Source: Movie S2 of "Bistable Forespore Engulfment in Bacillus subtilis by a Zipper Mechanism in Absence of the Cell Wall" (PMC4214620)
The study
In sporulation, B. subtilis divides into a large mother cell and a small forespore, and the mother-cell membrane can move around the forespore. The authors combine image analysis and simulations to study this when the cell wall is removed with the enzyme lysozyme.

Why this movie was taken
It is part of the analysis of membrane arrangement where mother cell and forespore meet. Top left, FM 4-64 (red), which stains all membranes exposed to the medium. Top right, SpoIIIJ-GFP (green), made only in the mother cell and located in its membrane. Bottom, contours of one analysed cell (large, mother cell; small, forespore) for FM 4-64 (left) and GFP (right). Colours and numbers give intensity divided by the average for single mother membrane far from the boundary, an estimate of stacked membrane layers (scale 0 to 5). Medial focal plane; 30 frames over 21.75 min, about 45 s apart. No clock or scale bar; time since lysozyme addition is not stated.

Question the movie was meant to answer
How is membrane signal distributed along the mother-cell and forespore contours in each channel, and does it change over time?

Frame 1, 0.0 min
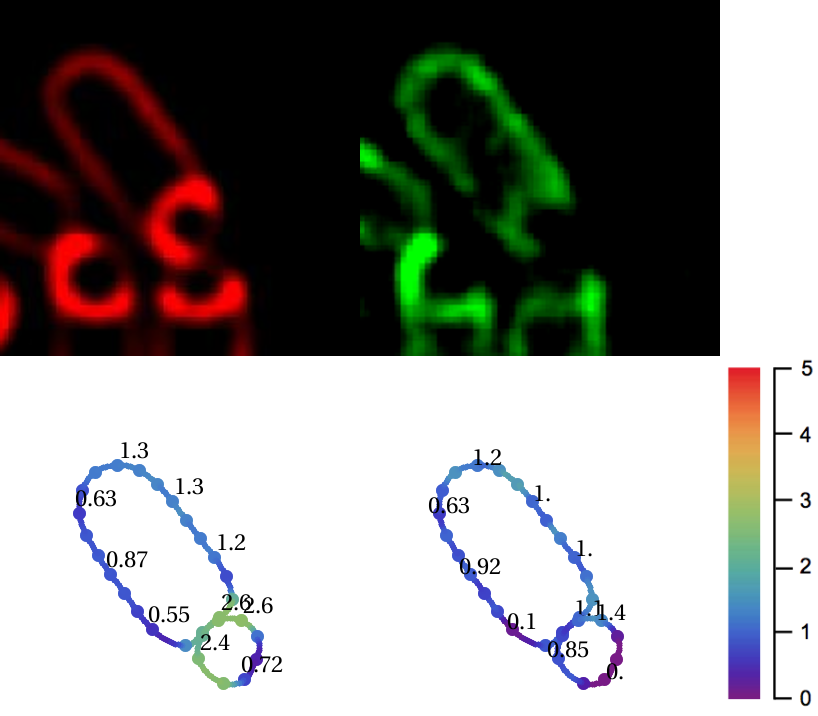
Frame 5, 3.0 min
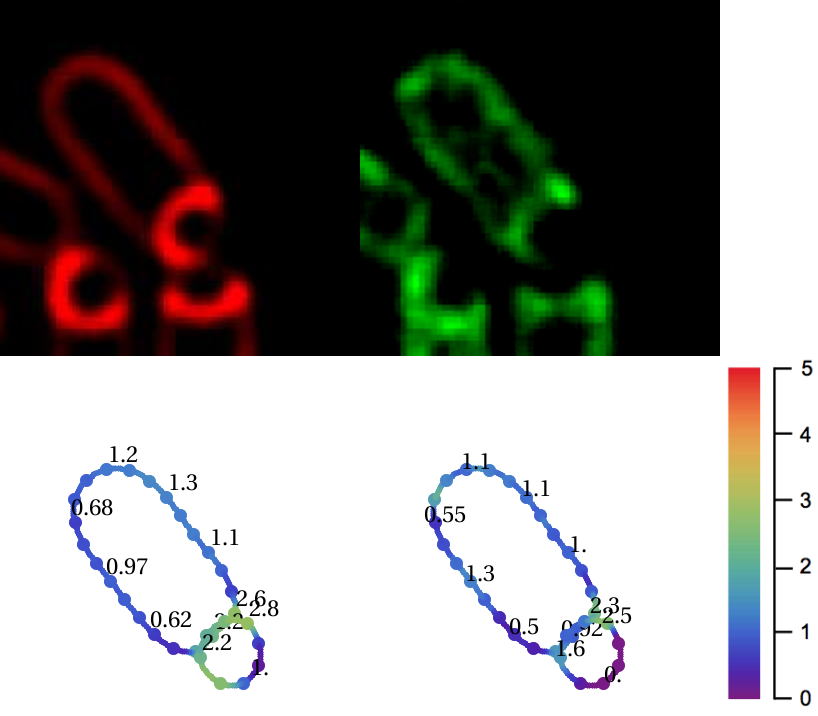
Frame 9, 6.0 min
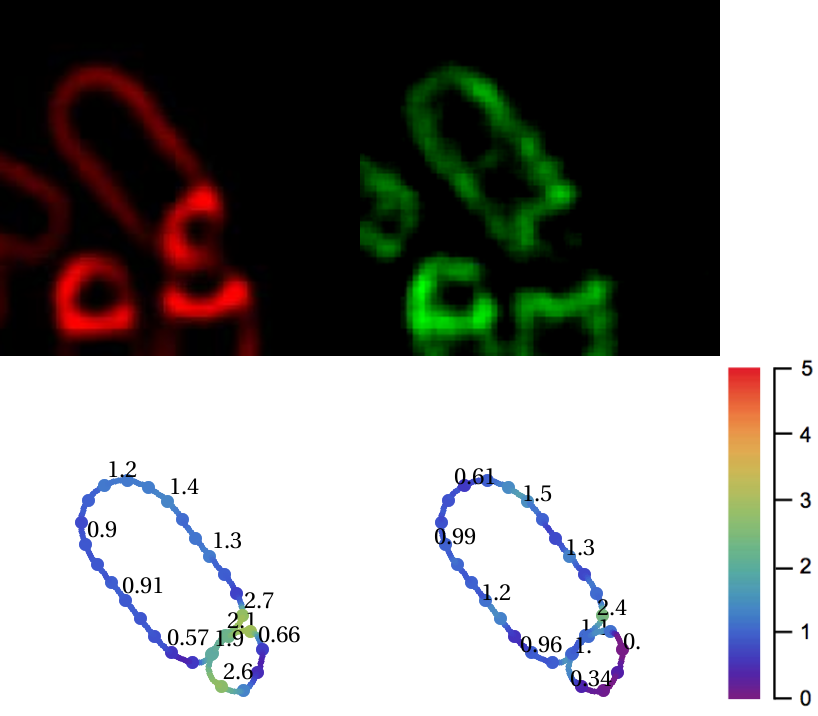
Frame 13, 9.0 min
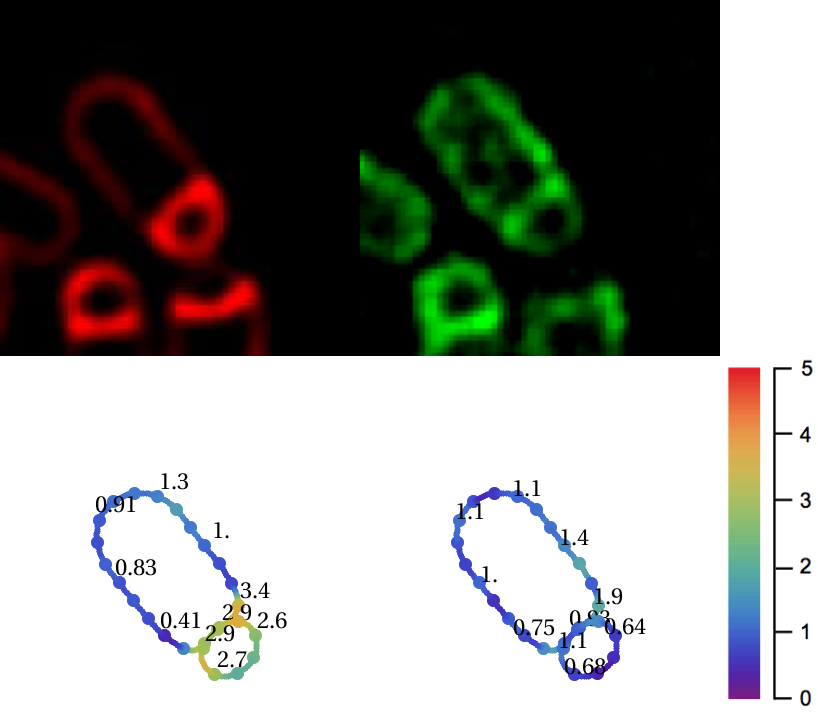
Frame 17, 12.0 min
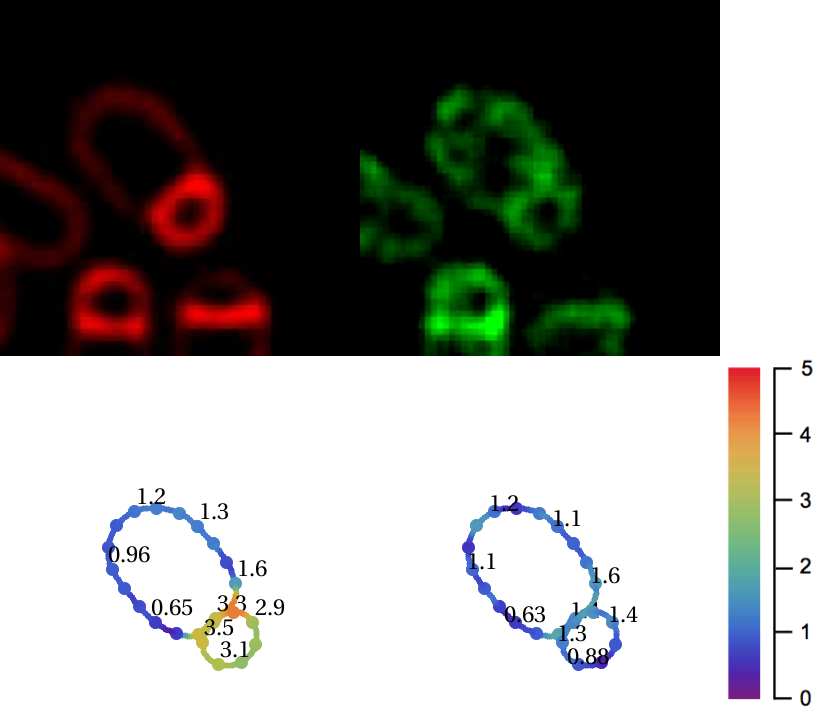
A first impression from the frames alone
A partly engulfed forespore is uncovered one arm at a time, leaving a flat septum. One arm of the third cup disappears by about 8.2 min and the other by about 11.2 min; a faint, apparently single forespore membrane is exposed and no arms convincingly return. Neighbours under the same treatment complete their rings, so the outcome looks two-way. Inference: each arm may need its own threshold of bonds or membrane supply.

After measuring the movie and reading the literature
A tilting, lopsided spore cup retracts
After the cell wall is digested, one half-swallowed bacterial forespore (1 of the 3 in this movie) loses its surrounding membrane, the left side seeming to go about three minutes before the right, but measured against the tilting septum both sides shrink in the same two steps from unequal starts, and withdrawal itself is already the paper's main subject.

The decisive test came out against the headline. The claim 'one arm at a time' needs the arms to shorten at different times relative to the cup's own base. Aligned to the septum, both arms of the third sporangium shorten in the same two intervals, frames 7-12 and 14-16, at four thresholds. The proposed threshold per arm is therefore not supported; bonds and membrane supply, which it also needs, cannot be seen here.

During sporulation the mother-cell membrane wraps the forespore like a cup. When lysozyme removes the wall, some wild-type cups close and others withdraw. In Movie S2 one of three cups withdraws and two neighbours close.

What the first reader saw is in the images. Viewed against the mother cell, the left arm is nearly gone by frame 12, 8.25 min, and the right by frame 16, 11.25 min. The septum stays bright, so bleaching or focus is unlikely. The exposed cap is faint, compatible with one membrane, and no arm returns by frame 30.

Two things make that order. The right arm is longer from frame 1, and the septum turns by about 11 degrees, raising the right end while lowering the left, then levels when the remaining right arm goes. When it levels, left cover partly returns. Some evidence remains the other way: the left loses slightly more in proportion by frame 12, and the right rebounds a little at frames 13-14 while the left does not. A small true lead of one side is not excluded.

In the other movies, retraction occurs in both opened. In the mother-cell frame two of four measured cells look one-sided, one of them weakly; in the septum frame none of the three measurable cells does. The fourth, in Movie S4, opens sideways and swings by about 75 degrees before squaring up. Tilting during withdrawal is thus seen in three of five hand-picked cells. What tilts them is untested; leftover wall or neighbour contact are guesses.

The source paper makes the two-way outcome its title and links it to SpoIIQ. Figs 1A and 7A show retraction, and Fig 7A cell 3 contains the sideways cup without comment. Supplement pages with experimental figures do not treat it. The nearest outside result opened, PMC5158138, describes cup rotation in walled, cephalexin-treated cells.

Verdict: a real retraction, already explained at the level of outcome; the sequence is largely initial inequality plus tilt. Only the tilt in wall-less cups may be additional. The 2006 paper that supplied the images was not available to check.

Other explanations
1. Each arm has its own bond or supply threshold. About 5%. For: mother-frame gap of about 3-4.5 min; right rebound at f13-14. Against: shared timing in the septum frame; S1BL and S4A parallel. Not testable here: bonds and membrane supply are not imaged.
2. Edge released locally, one side slightly ahead, in addition to tilt. About 8%. For: left proportionally smaller at f13-15. Against: difference is a few upscaled px in one cell.
3. Pure rotation with no retraction. About 3%. Against: both arms shorten and bright arc falls from 192 to about 160 deg.
4. Arms move out of the plane. About 4%. Only one plane exists, so it cannot be excluded; steady septum and repeats in S1/S4 argue against.
5. Contact with the analysed forespore, whose cup closes near f10-16, may cause the tilt: possible, untested.
6. Bleaching or saturation: does not explain arm loss with a steady septum; saturation can hide early right-arm change.

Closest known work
PMC4214620 (source, opened): same preparation, retraction versus completion; no side-by-side timing. PMC5158138 (eLife 2016, opened, passages): in walled, cephalexin-treated cells the edge 'retracted on one side while advancing slightly on the other', read as cup rotation; same tilt, but wall present and no full withdrawal. Left as new: only that retracting wall-less cups can tilt as they withdraw (S2c3, S4A, S4B). PMC12720343 (opened, passages): nothing on protoplast retraction found. PMC9600426 and PMC6684271: search results only. Broder and Pogliano 2006, source of the images, not returned, not read; it may show this.

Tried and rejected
My earlier reading that one side really goes first in 3 of 5 cells: withdrawn after the septum-frame test. Ring tracking from poor centres failed and was redone. Angular cover merges with touching neighbours (S1BL after f11, S2c1) and was not used there; the same method does see growth in S1eng and S2c1. Septum fit fails for S4B at f15-16 and, at the lowest threshold, S4A at f7. Frame differences show no repeated or spliced frame at f9-16. Mother-cell volume of this cell not measurable: it leaves the field. No 3D, bond or wall label data.

